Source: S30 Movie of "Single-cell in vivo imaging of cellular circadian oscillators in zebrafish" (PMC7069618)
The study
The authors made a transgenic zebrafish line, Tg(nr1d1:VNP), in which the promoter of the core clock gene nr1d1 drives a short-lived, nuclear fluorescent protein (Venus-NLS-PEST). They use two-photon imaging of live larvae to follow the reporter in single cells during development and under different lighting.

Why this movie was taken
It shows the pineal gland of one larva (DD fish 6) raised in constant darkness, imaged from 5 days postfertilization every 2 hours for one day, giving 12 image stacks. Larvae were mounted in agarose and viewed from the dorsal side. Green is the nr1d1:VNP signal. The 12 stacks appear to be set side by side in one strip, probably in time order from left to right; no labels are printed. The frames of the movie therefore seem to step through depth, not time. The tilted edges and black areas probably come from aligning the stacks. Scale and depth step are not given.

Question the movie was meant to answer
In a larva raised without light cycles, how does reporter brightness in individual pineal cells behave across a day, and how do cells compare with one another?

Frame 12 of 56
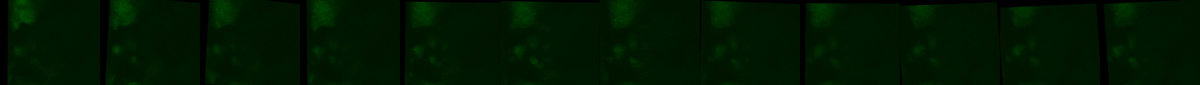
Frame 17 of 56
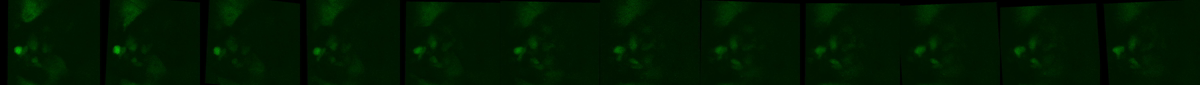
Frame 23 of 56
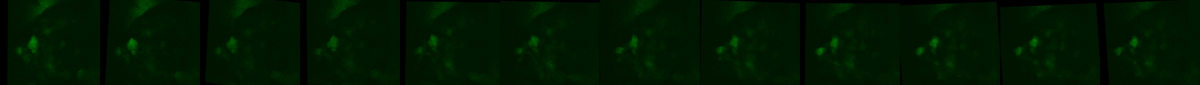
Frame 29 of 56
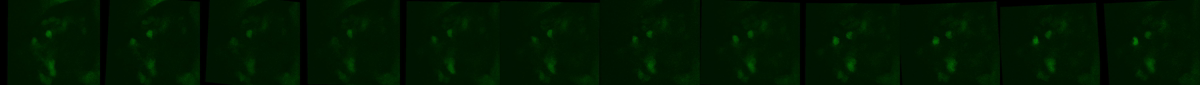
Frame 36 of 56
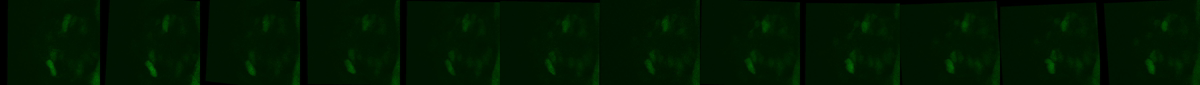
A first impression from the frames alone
Reporter falls in nearly all cells within one 2-hour step at the start, more than the surrounding tissue does. Nuclei at many depths dim between the second and third time points (17-39% in the earlier measurements), while edge tissue dims by only 12-14%. Maxima then return by about 12-22 h, most often near 16 h. This is early for a single 24-h cycle. Inference: part of the fall is imaging, but the rest could be an acute response of dark-raised, light-sensitive pineal cells to mounting, handling or the imaging light, which transiently represses the promoter or nudges their clocks. A real common trough is the alternative. If imaging is itself a stimulus, the darkness recording does not show an unperturbed gland.

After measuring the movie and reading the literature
Dark-raised pineal cells dim soon after imaging starts
In one zebrafish raised in darkness, 22 of 23 glowing spots in and beside the pineal gland dimmed within one early two-hour step, and the measured nuclei dimmed more than one neighbouring tissue; whether optics, handling or the fish's own clock is the cause was not tested.

First, what could not be tested. The claim that the reporter itself falls needs a stable second fluorophore, and the claim that imaging or handling causes it needs recordings begun at other clock hours. Neither exists here. The cause is therefore untested.

What is seen is a fall. In DD fish 6, 22 of 23 spots dim between the second and third stacks, with a median ratio of 0.71; the 18 nuclei range from 0.61 to 0.85. It does not depend on stack 3 alone: 13 of 13 bright nuclei are still dimmer in stack 4 than in stack 2, median 0.73.

Is it more than the tissue loses? Against the upper-left tissue, yes: that falls to 0.89 and returns to 0.95, and all 13 nuclei lie below it. Against other references, much less. The lower-right edge is at 0.79-0.89 by stack 4, and an automatic mask falls to 0.76, nearly the nuclear value. I suspect that mask contains out-of-focus reporter light, but did not show it. Stack 3 is also displaced, with nuclei 13% wider in z.

Recovery is weaker than stated. The first stack is the brightest in 16 of 23 spots. Only 6 of 18 nuclei have their later maximum near 16 h, and about half regain their second-stack level.

Other fish do not repeat a nucleus-specific fall. DD5 (25 of 25 spots, 0.75) and DD7 (27 of 37, 0.92) dip one step earlier, but haze near the gland falls to 0.69 and 0.73. LD fish rise at that step, with 0 of 37 and about 2 of 36 spots falling. The hourly DD movie is too dim and jumpy to use.

I put a real reporter fall in DD6 at 50%, and optics, registration and bleaching alone at 50%. Repression by imaging light is the weakest cause, since the authors say nr1d1 is light-induced. Handling or temperature is plausible: temperature shifts alter per1b in dark-kept zebrafish (PMC3984786). A residual trough is also possible, because every 2-hourly run began at the same hour.

The paper plots these cells in Fig 5i, on a scale that flattens them, and does not discuss an early fall in the passages read. A reviewer noted that many DD cells seemed rhythmic. S4 Fig and Table J could not be opened. What remains is a caution that early stacks may not be a baseline, not evidence that imaging acts on the clock.

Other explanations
R1 Wholly optical, registration and bleaching, 50%. For: displaced and z-blurred stack 3, tissue falls, DD5/DD7 haze falls as much as nuclei, automatic mask 0.76. Against: 13 of 13 DD6 nuclei fall more than the upper-left tissue and stay low in stacks 4-5.

R2 Acute response to mounting, MS-222 or temperature change, 25%. Untested. For: early dip in 3 of 3 two-hourly DD fish; larvae were anaesthetised, embedded, then kept unanaesthetised at 28 +/- 0.5 C; temperature shifts change per1b and one temperature cycle starts rhythms in dark-raised larvae. Against: the main fall is at 1->2 in two fish and 2->3 in one; no nr1d1 result in the passages read.

R3 Shared residual circadian trough, 20%. Untested: all 2-hourly runs start at the same ZT. For: the median trace is lowest at ZT3-5 in all three DD fish and rises later. Against: LD fish rise at these hours (their tissue does too, so that rise is not purely nuclear); in DD6 the individual minima are split between stack 3 (10 of 23) and late stacks (10 of 23 in stacks 10-12); a 30% fall in one step is abrupt.

R4 Imaging light represses the promoter, 5%. Untested. Against: the authors told reviewers nr1d1 is light-induced; 900 nm two-photon at 33-35 mW, which they say has undetectable effects; LD fish under the same laser rise, though room light may mask an effect.

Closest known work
Nearest, opened in passages: PMC3984786. Acute temperature shifts change per1b in zebrafish kept in darkness, and one temperature cycle starts rhythms in dark-raised larvae. Same: a brief non-light cue can change clock-gene expression. Differs: per1b, whole animals, a deliberate stimulus. Left as new: only an early shared fall of an nr1d1 reporter in single pineal cells of one dark-raised fish, cause unknown.
- PMC7069618 (source, opened): same movies; reports dampened DD oscillations, not this fall.
- PMC4009245 (opened, passages): light induces pineal per2; DD pineal cells thought out of phase.
- PMC3039656 (opened, passages): light pulses induce most of 117 regulated genes and repress some; no nr1d1 result in passages returned.
- PMC546037 (opened, passages): per3-luc larvae need light cycles for rhythms; no matching early fall in passages returned.
- PMC11458748 (tricaine and brain activity), PMC9637160 (near-IR laser changes gene expression in cultured cells): not opened, leads only.

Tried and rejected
- Single bad stack as the whole cause: rejected for DD6, stacks 4 and 5 stay low.
- Peak blur alone: unlikely, a large box still falls to 0.78; z-blur contributes.
- Saturation: main-movie maximum 198 of 255.
- Depth-dependent attenuation: no significant correlation with z, n=18, weak test.
- Automatic tissue mask: its result (0.76) goes against nuclear specificity; I distrust it because it may mix reporter haze and edges, and in DD5 it gave erratic values. Hand regions were chosen afterwards.
- S32 as a test of start time: too dim (maximum 79), 15-20 spots, and an abrupt drop at the 20th stack.
- 12-hourly DD movies were not opened (limit reached).

